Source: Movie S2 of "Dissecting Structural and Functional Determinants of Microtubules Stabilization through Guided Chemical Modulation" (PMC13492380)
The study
The authors make paclitaxel derivatives that stabilise microtubules, compare the microtubule structures they produce, and test how these affect motor-driven transport and the binding of the protein Tau.

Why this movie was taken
It is the vehicle (DMSO) control of a set comparing several drugs. Living, non-differentiated human SH-SY5Y neuroblastoma cells were loaded for about 15 min with Cy5-DBP, a fluorescent peptide that binds the dynein light chain LC8 and is used to follow retrograde transport; the medium was then replaced with peptide-free medium. Red is taken to be Cy5-DBP; the grey background appears to be a transmitted-light image (not stated). Single panel, confocal microscope, 63x oil objective, two-layer z-stacks, stated interval 1.793 s for 3 min. The printed clock runs from 00:00 to 02:59 (read as min:s). Scale bar 10 µm.

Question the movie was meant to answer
How do the dynein-probe particles behave over three minutes in cells given no microtubule drug?

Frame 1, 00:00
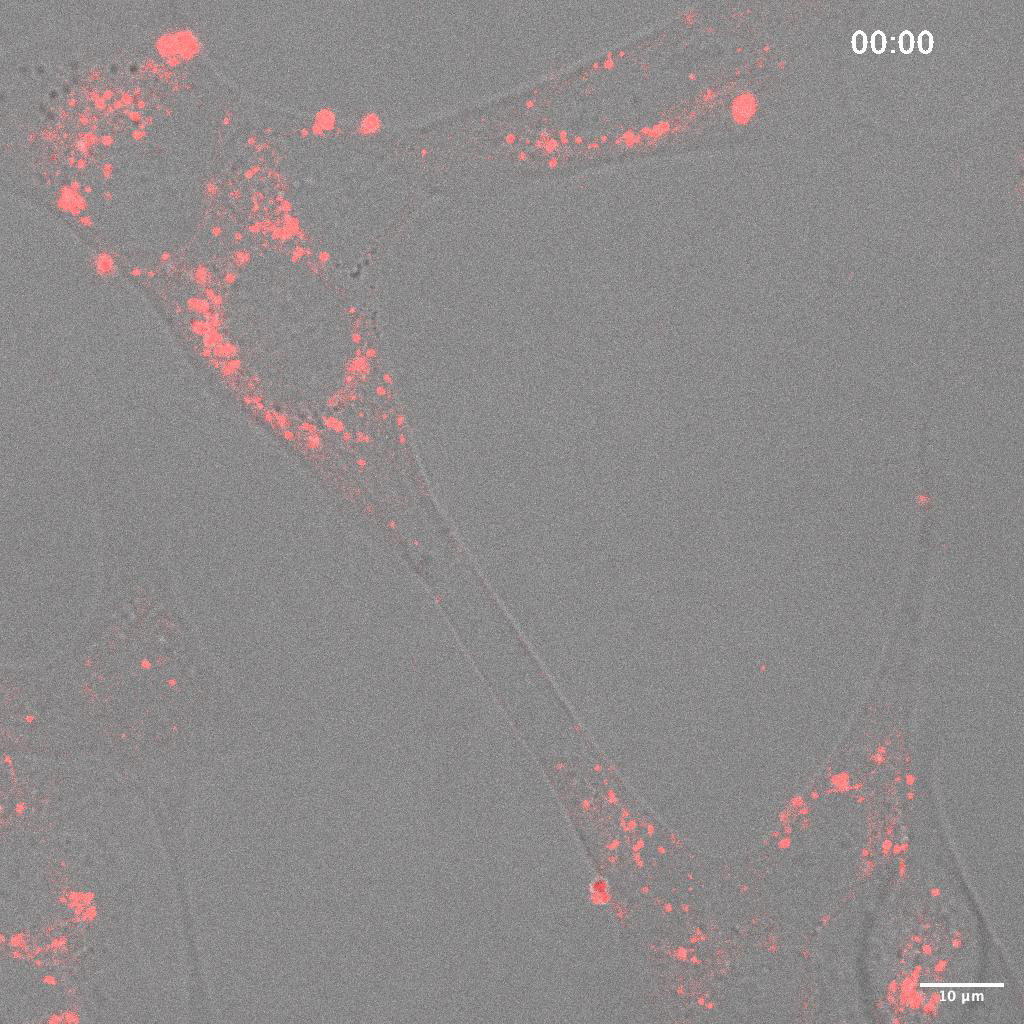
These neuroblastoma cells move cargo along microtubules, whose plus ends mostly point outward from a centrosome near the nucleus in undifferentiated cells. Cytoplasmic dynein walks toward the minus ends, carrying endosomes and lysosomes inward, while kinesins pull outward; many vesicles bind both motors, so pauses and reversals are normal. Cy5-DBP is meant to report the dynein side by binding the light chain LC8. LC8 also has partners outside dynein, and peptide taken up by endocytosis could simply sit inside vesicles, so a spot is not proof of an active motor. With DMSO alone, the microtubules should keep their normal dynamics, giving the baseline for the taxane derivatives.

The cells have already taken up the probe and hold it mostly as discrete puncta. In the enlarged cell these crowd around a nucleus that excludes them, as expected if earlier inward transport delivered them there, though one frame cannot show that. The long process joining this region to the cells below holds only a few small puncta, so single runs should be easiest to follow there. Larger bright bodies at cell margins, several micrometres across, are probably clustered vesicles or peptide aggregates stuck to the surface, and I would expect them to move little.

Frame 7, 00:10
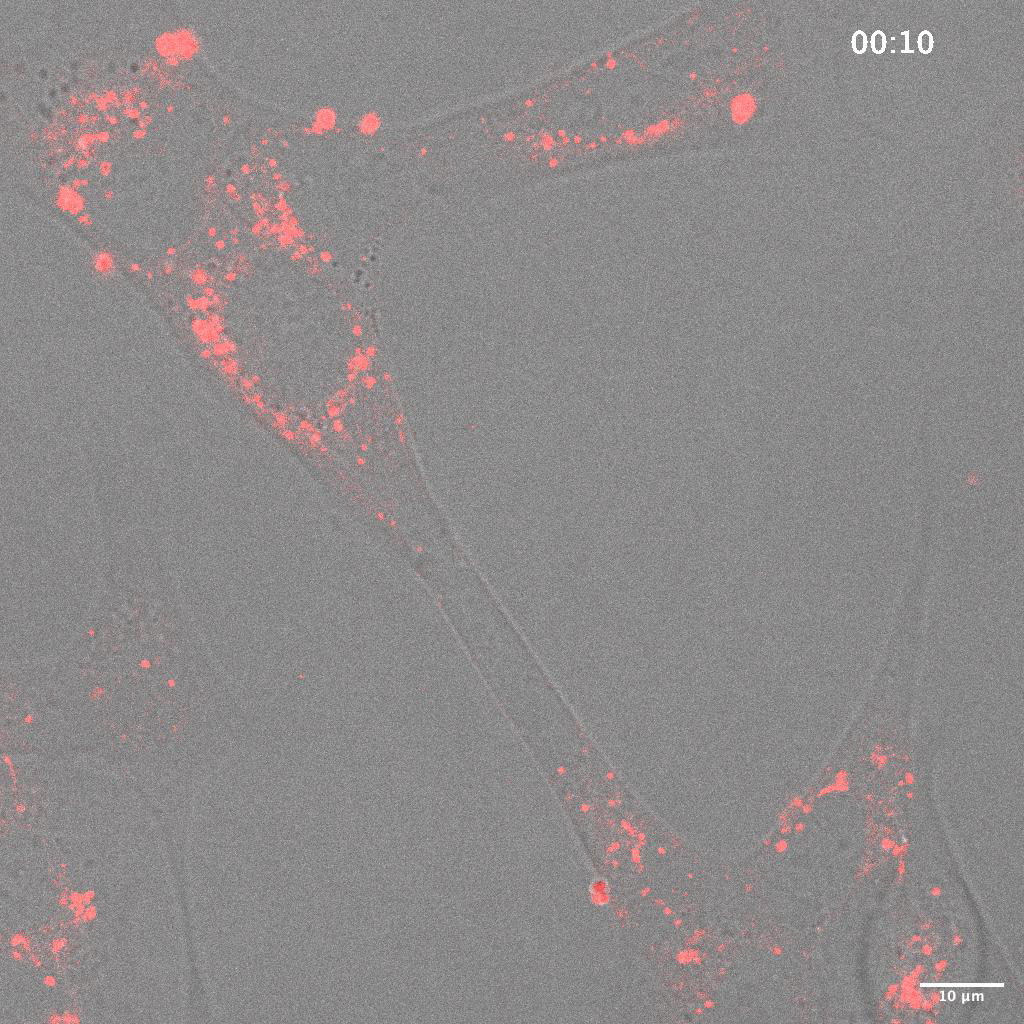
The puncta are mostly jostling in place. Over ten seconds, those packed around the nucleus shift by about a micrometre or less and rearrange within their clusters, while the overall perinuclear distribution holds. In other cells, dynein can carry a vesicle at around 1 µm/s, enough to cover several micrometres in this time, so most of these are probably not on sustained runs. Tethering, crowding or opposing kinesin and dynein could each confine them. Small puncta where the long process leaves the cell body change position more noticeably, but they are too alike and too faint to assign a direction safely.

In the lower right cell, a compact bright spot becomes elongated along the nuclear margin; an endosome being pulled into a tubule, or a second vesicle moving alongside, would both fit. The large marginal bodies stay put, as expected. A few isolated spots appear and vanish outside the cells, so they are probably peptide particles drifting in the medium, not motor-driven cargo.

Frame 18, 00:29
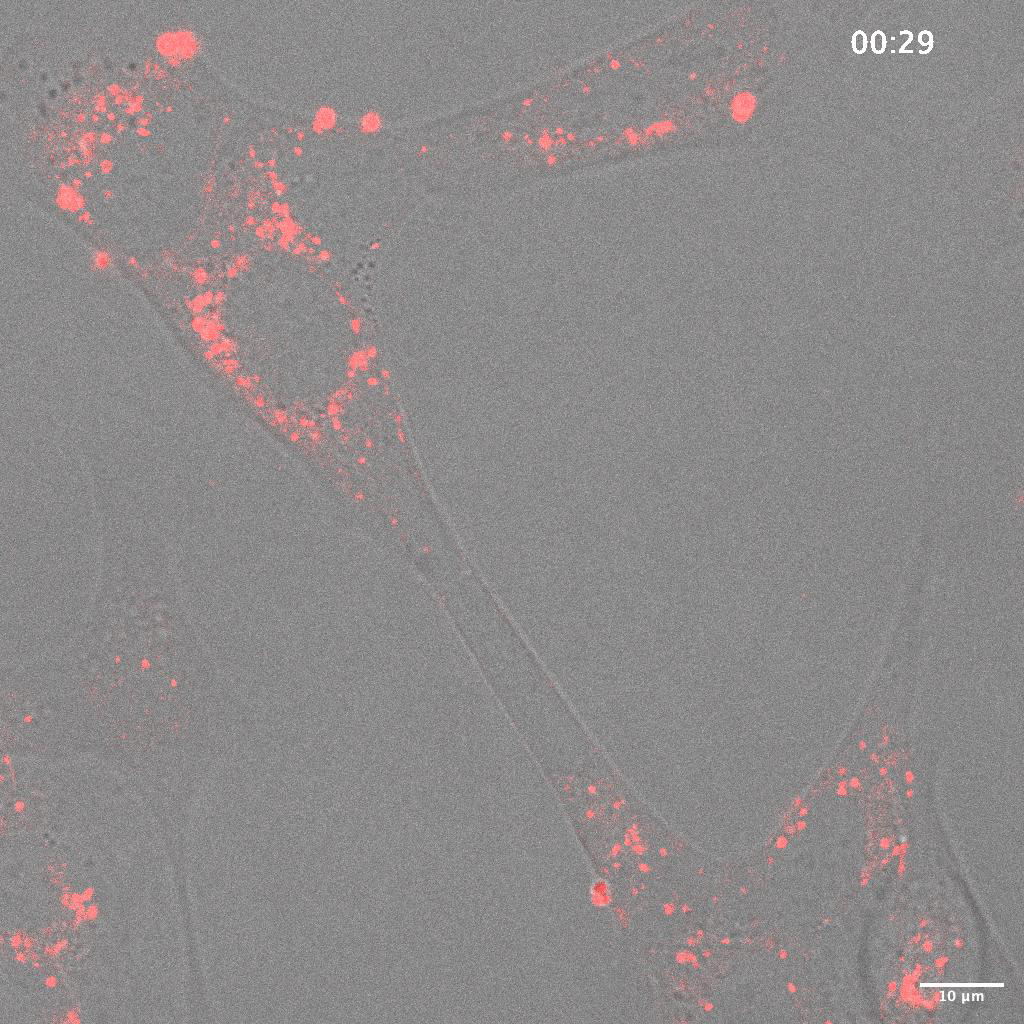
In the lower right cell, the elongated body beside the nucleus comes apart. It is about 4 µm long at the start, bends and draws together by about 00:21, and by 00:26 to 00:29 has resolved into a few round puncta within about 2 µm of each other. This favours several vesicles that lined up and then separated, though a tubular endosome that retracted and divided would look similar. Short pulls by opposing motors could drive either, but the pieces stay local, so none makes a sustained run.

The contents of the long process are meanwhile sliding toward the lower cell. The unlabelled granular texture inside it moves that way at about 0.07 µm/s, and the lower cell's front rank of puncta withdraws by about 2 µm. The unlabelled material takes part, so this is probably bulk flow, driven by contraction or by motors sliding whole microtubules, and not vesicles walking singly. No punctum crosses the process at motor speed.

In the enlarged cell, the perinuclear clusters keep their places. The large marginal bodies shift by no more than about 0.5 µm, whereas a particle outside the cells drifts and leaves, as expected for peptide in the medium.

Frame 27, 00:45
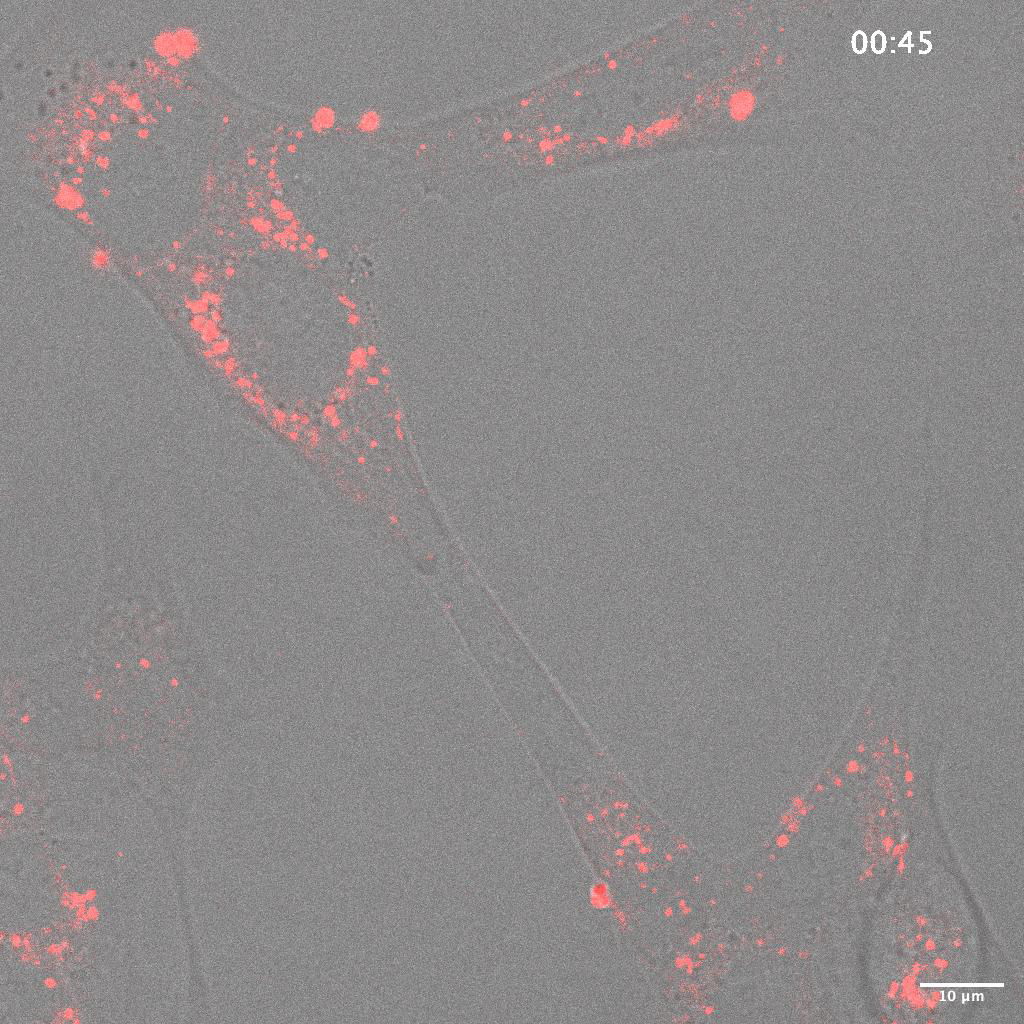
The contents of the long process keep flowing toward the lower cell. That cell's front rank of puncta has now withdrawn about 4 µm since 00:00, and faint specks on both edges of the process move the same way, together with its unlabelled texture at about 0.07 µm/s. The middle of the process has also thinned from about 6.5 to 5.7 µm between its edges. Material is therefore probably being drawn in bulk into the lower cell, as a retracting process would do, and the specks are carried with it. The puncta at the enlarged cell's end of the process do not join the flow.

Around the enlarged cell's nucleus, the vesicles keep reshuffling locally. The cluster above the nucleus merges and separates into puncta from one frame to the next without a clear trend, while the larger group along the opposite side holds its place. On the far nuclear margin, a few puncta line up into a short streak by 00:45, perhaps vesicles sharing a track. None of these makes a traceable long run, so the untreated baseline here is mostly confined motion, which does not by itself show that dynein is inactive.

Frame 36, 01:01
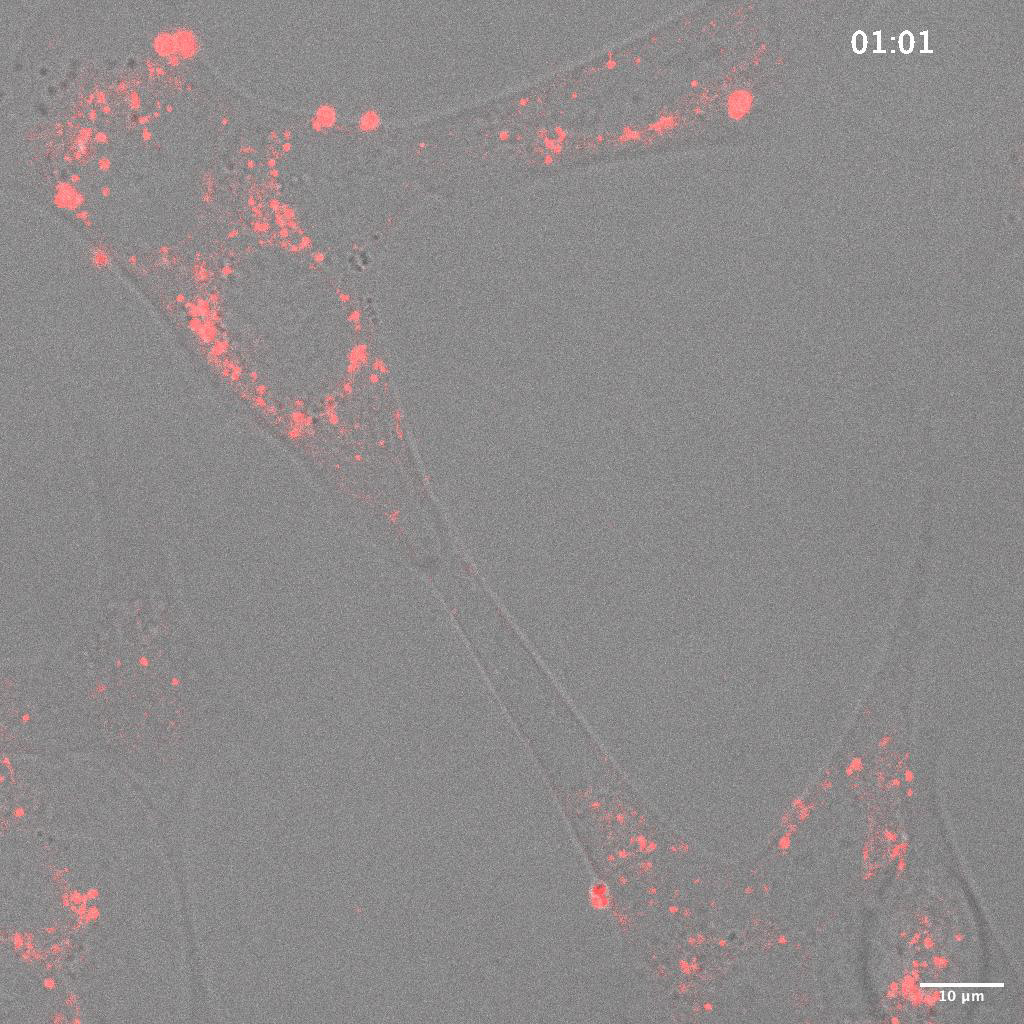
The vesicles in the enlarged cell now gather at one site. At the end of the nucleus facing the long process, puncta strung along the margin at 00:45 draw into a compact group about 2 to 3 µm across by 00:59 to 01:01, roughly doubling the largest merged area. Short dynein-driven pulls toward a shared site could do this, but so could tethering between endosomes; merging of blurred spots does not show membrane fusion. The cluster above the nucleus still fluctuates without a trend, so I read no regrouping there.

On the far nuclear margin, the short streak resolves into separate round puncta by about 00:52. This fits neighbouring vesicles that briefly lined up, although a retracting tubule is not excluded.

A punctum near the base of the process barely moves, yet the specks farther along continue toward the lower cell, the brightest advancing nearly 1 µm. The flow therefore begins beyond the enlarged cell's tip, which suggests that most of the process belongs to the lower cell.

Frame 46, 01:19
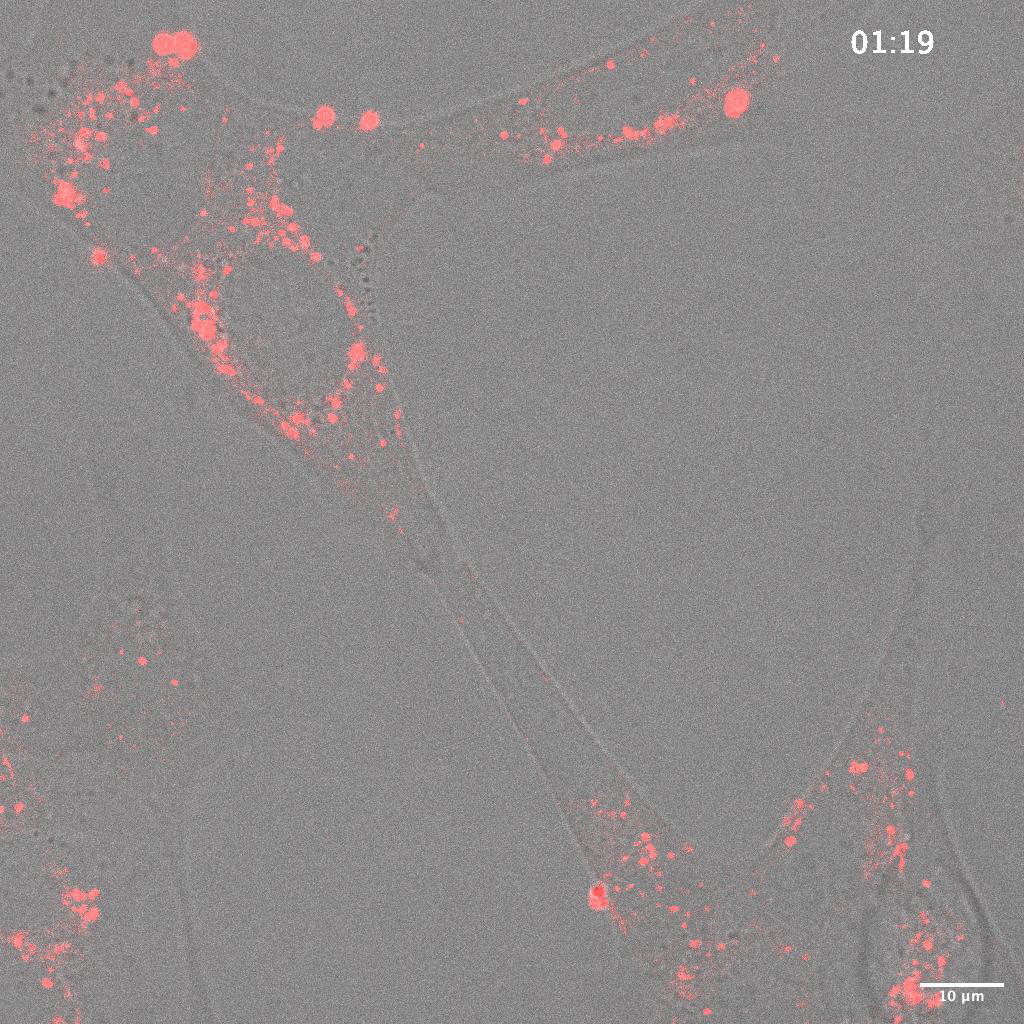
One faint speck moves against the flow in the long process. Between about 01:06 and 01:17 it travels roughly 2.3 µm toward the enlarged cell along one edge, at about 0.2 µm/s, then turns and drifts back toward the lower cell like its neighbours. Bulk flow cannot carry a speck upstream, so a motor is the likelier cause. If this stretch belongs to the lower cell the run is outward, as kinesin would give, but ownership and microtubule polarity are not shown. The brightest speck on the other edge keeps moving with the flow, about 1.4 µm since 01:01.

Elsewhere the vesicles pair and part locally. In the tapering cell at lower right, a rounded punctum near the narrowing end gains close neighbours by about 01:10 to 01:15 and forms a broader body roughly 2 µm across by 01:19. Docking or tethering could produce this, but so could overlap of vesicles too close to resolve. A small cluster in the upper right cell comes apart, whereas the group at the enlarged cell's nuclear end facing the process stays gathered. The punctum at the base of the process remains within about 1 µm.

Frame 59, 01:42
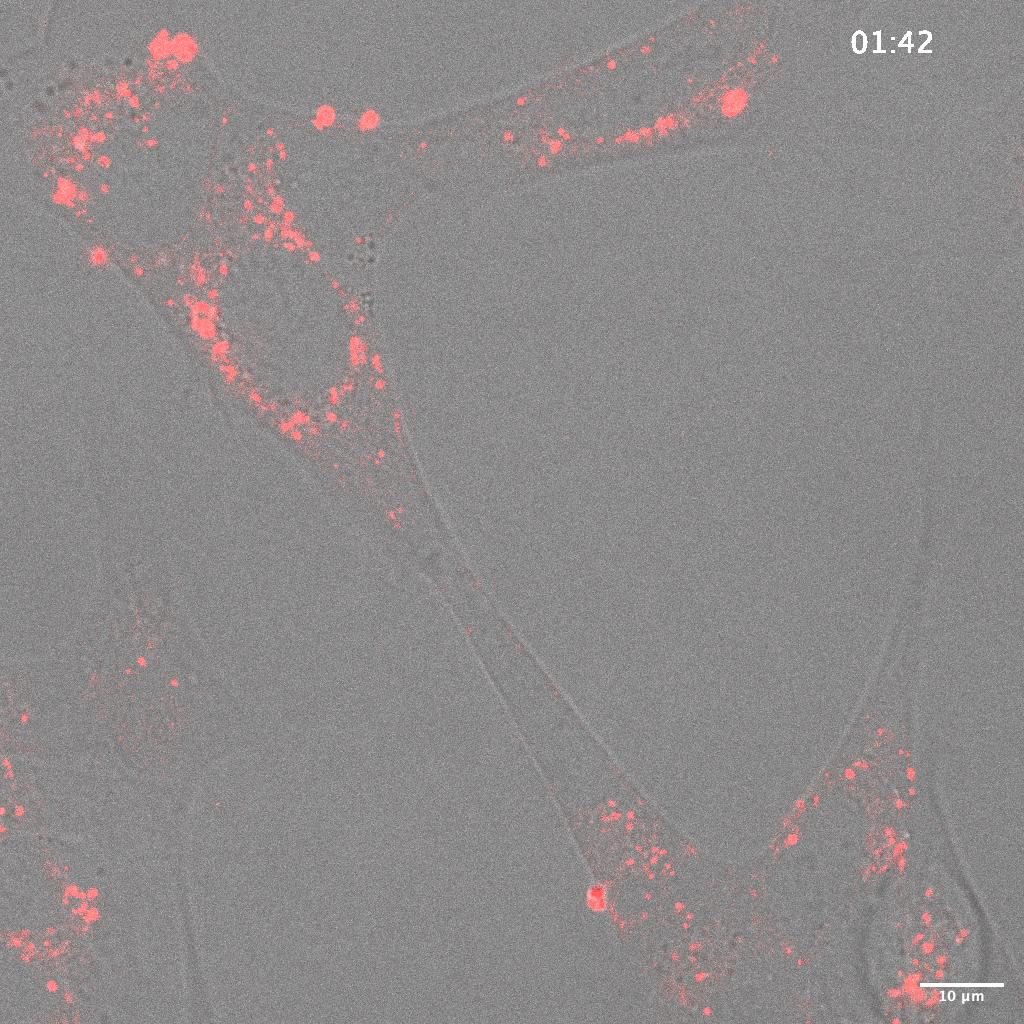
The probe-bearing vesicles mostly keep exchanging neighbours without leaving their territories. The tapering cell shows this most clearly: the broader body seen at 01:19 has resolved by 01:42 into a distinct punctum and a fainter neighbour about 1 to 1.5 µm away. That separation favours transient docking or optical overlap over fusion, although a vesicle that fused and then divided could look the same.

In the enlarged cell, the puncta above the nucleus become somewhat more distinct from about 01:31, while the group at the end facing the long process stays gathered. Short, opposing kinesin and dynein pulls probably contribute, but crowding and passive jostling could suffice.

The punctum at the base of the process remains confined within about 1 µm. Farther along, specks on both edges can be followed from frame to frame, and they drift together toward the lower cell, the brightest by about 1.6 µm since 01:19. At about 0.07 µm/s this matches the moving texture of the process, so they are probably carried by its contents and are not evidence of dynein runs.

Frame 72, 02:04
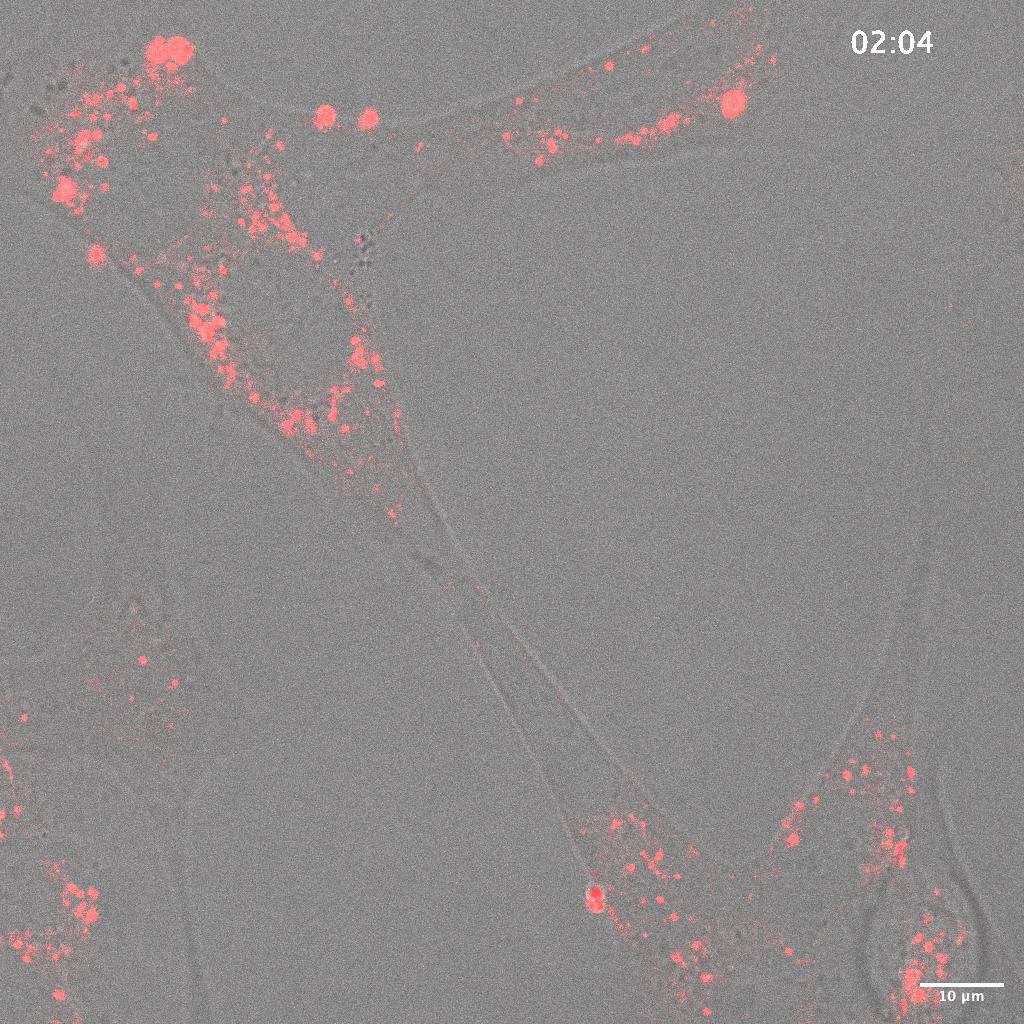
A few vesicles now break away from confinement and make short, directed runs. In the lower cell, a bright punctum that had been still leaves its place just after 01:42, covers about 3 µm in roughly 5 s and stops against a neighbour at about 01:47. Over nearly the same time, a faint punctum in the cell at the left margin moves almost 5 µm at about 0.5 µm/s and then stays put. Straight travel at this speed, starting and ending in rest, is hard to explain by jostling, so motors on microtubules probably drive it. I cannot tell which is inward, because the nucleus and the microtubule polarity are uncertain in both places.

The perinuclear groups remain more static. Along the enlarged cell's nuclear margin nearest its free edge, a dense mass stays compact until roughly 01:57, then shows more separable puncta by 02:04. This suggests a loose assembly of vesicles rather than one large organelle.

In the long process, the punctum at the base stays confined while the brightest speck beyond it drifts nearly 2 µm farther toward the lower cell, still at the speed of the bulk flow.

